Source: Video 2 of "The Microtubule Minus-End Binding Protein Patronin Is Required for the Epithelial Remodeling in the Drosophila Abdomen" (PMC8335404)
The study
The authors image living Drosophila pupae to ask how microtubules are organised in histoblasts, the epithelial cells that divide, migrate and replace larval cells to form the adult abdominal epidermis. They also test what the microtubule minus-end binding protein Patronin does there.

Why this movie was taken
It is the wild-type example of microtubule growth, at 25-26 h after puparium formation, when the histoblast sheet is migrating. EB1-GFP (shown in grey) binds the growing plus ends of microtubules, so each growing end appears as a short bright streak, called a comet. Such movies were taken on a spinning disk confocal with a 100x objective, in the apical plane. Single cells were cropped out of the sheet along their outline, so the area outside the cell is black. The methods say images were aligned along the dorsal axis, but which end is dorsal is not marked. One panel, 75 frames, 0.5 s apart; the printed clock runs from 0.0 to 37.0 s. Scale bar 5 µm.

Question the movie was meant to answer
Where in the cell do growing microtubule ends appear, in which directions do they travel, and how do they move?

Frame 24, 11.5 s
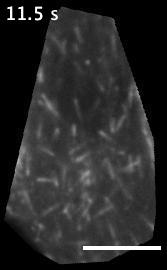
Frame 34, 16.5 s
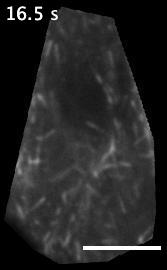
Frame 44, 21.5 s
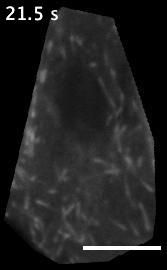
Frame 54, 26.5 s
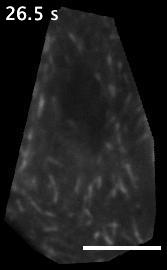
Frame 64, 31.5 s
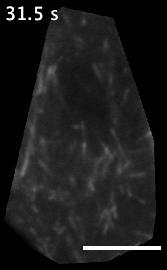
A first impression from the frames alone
A short-lived, star-like hub with several arms, at least one clearly growing outward. Seen: from about 20 to 23 s, EB1 streaks point in several directions from one small region (sideways into the cell, toward the broad end, obliquely to the border, toward the oval). The sideways arm has its bright head away from the hub and moves about 1 µm inward in 2 s. The arm toward the broad end also appears farther out and longer by 23-24 s. Another splayed inverted-V cluster sits roughly 1 µm away at 26-27 s. Known: EB1 marks plus ends, so several outward-moving ends imply minus ends gathered near their origin. Inference: this may be a transient, off-centre apical minus-end cluster or a centrosome just below the plane. The notes tested other junctions and found crossings, but did not examine this one. Chance overlap in a crowded flank remains possible.

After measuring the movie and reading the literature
Microtubules growing outward from near one small spot
In one fly skin cell, three growing microtubule ends appear within about 0.6 µm of one spot and move away in different directions, but a shared origin is not shown to beat chance, others grow inward there, and the authors already describe such outgrowths in this movie.

EB1-GFP marks growing plus ends, so comets leaving one spot in several directions would place minus ends near it. The first reader saw such a star beside the nucleus-like dark oval at 20-23 s.

Two needed tests are missing or negative. No minus-end or centriole marker was imaged, so the cause is untested. And convergence is not shown to exceed chance: position jitter reproduces the meeting of the four arms with P 0.07-0.15 and of the three nearest arms with P 0.28-0.39.

The star itself is real in the pixels. All 4 tracked arms move outward at 0.35-0.51 µm/s, and their lines meet with an rms miss of 0.18 µm. Followed backward, 3 of 4 first appear within about 0.6 µm of the point, over about 3.5 s, with no continuous trace coming in from the far side; the fourth is seen only from about 0.9 µm out. The same test does follow a known incoming comet back about 4 µm.

The star is not purely outward. One comet comes in from the border and ends in a bright, nearly still body about 0.6 µm away; another later passes through. Among automated tracks aimed at the point, 8 go outward, 4 inward and 1 through at the stricter threshold.

A first automated convergence test missed injected asters and was discarded. With wider settings, this site has the most outward directions in its window. Jitter rarely matches that at this spot (p 0.00-0.03), more often somewhere in the window (0.11-0.16), and nearly always somewhere in the movie (0.93-1.00); time-reversed tracks score as high elsewhere. The spot was picked by eye, so the local value overstates the case.

A brief local group of non-centrosomal minus ends and chance neighbours plus crossings are about equally likely. A centrosome is unlikely: an incoming comet ends in the bright body, and the authors see no functional centrosome in interphase histoblasts. The mutant movie gave no clear case and is a poor test.

The source paper, citing this movie, already reports multiple EB1 outgrowths from the same spot and suggests small astral-like networks at Patronin foci; its figures do not mark this site. Growth in all directions from Patronin foci is shown in the oocyte (PMC4943857). What is left is one tracked, undecided example, so interest is low.

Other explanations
1. Chance: independent, neighbouring starts plus crossings in a crowded flank (about 0.43). For: whole-movie p near 1, A-C convergence P 0.28-0.39, first appearances spread from -0.3 to 0.9 µm and about 3.5 s, inward stars as common. Against: local p 0.00-0.03; no incoming trace for A, B, C.
2. Active centrosome just below the plane (about 0.07). For: off-centre site beside the nucleus-like oval, bright body lasting about 5 s. Against: an incoming comet ends in that body, about 0.6 µm from the meeting point; the paper sees no functional centrosome in interphase histoblasts. No marker here.
3. Branching or regrowth from existing microtubules, or comets rising into the plane (about 0.08). Could explain B and D appearing away from the point. Untestable in one plane.
4. Display or splice artefact (under 0.01): frames change smoothly.

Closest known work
Nearest: PMC8335404 (opened, the source). Same cell type and same movie; the class of event and the Patronin-focus reading are already stated in words. Left as new: only timing, tracking and a chance test for one site, which does not decide.
PMC4943857 (opened, passages): microtubules grow in all directions from Shot/Patronin foci in the oocyte, and from the region of apical Patronin foci in follicle cells; marker present, different tissue.
PMC8253823 (opened, passages): EB1 comets leave Cnn-positive centrosomes in the salivary placode; minus ends released and bound by Patronin.
PMC6162459 (opened, passages): review of Drosophila organising centres.

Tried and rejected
The first tracker settings missed arms. A strict convergence test called the site ordinary but failed an injected-aster control, so neither counts; it was redone with wider settings. Those settings were chosen after the hub had been seen. Angle permutation is uninformative because clustered starts alone reproduce the score. A guessed outward late arm (F) was wrong: that comet moves inward. Arm D was first counted as leaving the hub; it is seen only from about 0.9 µm out. Two other high-scoring sites, (101,140) and (56,185), showed crossings and branching streaks without a clear common origin. The inverted V at frames 52-55 was seen but not tracked.

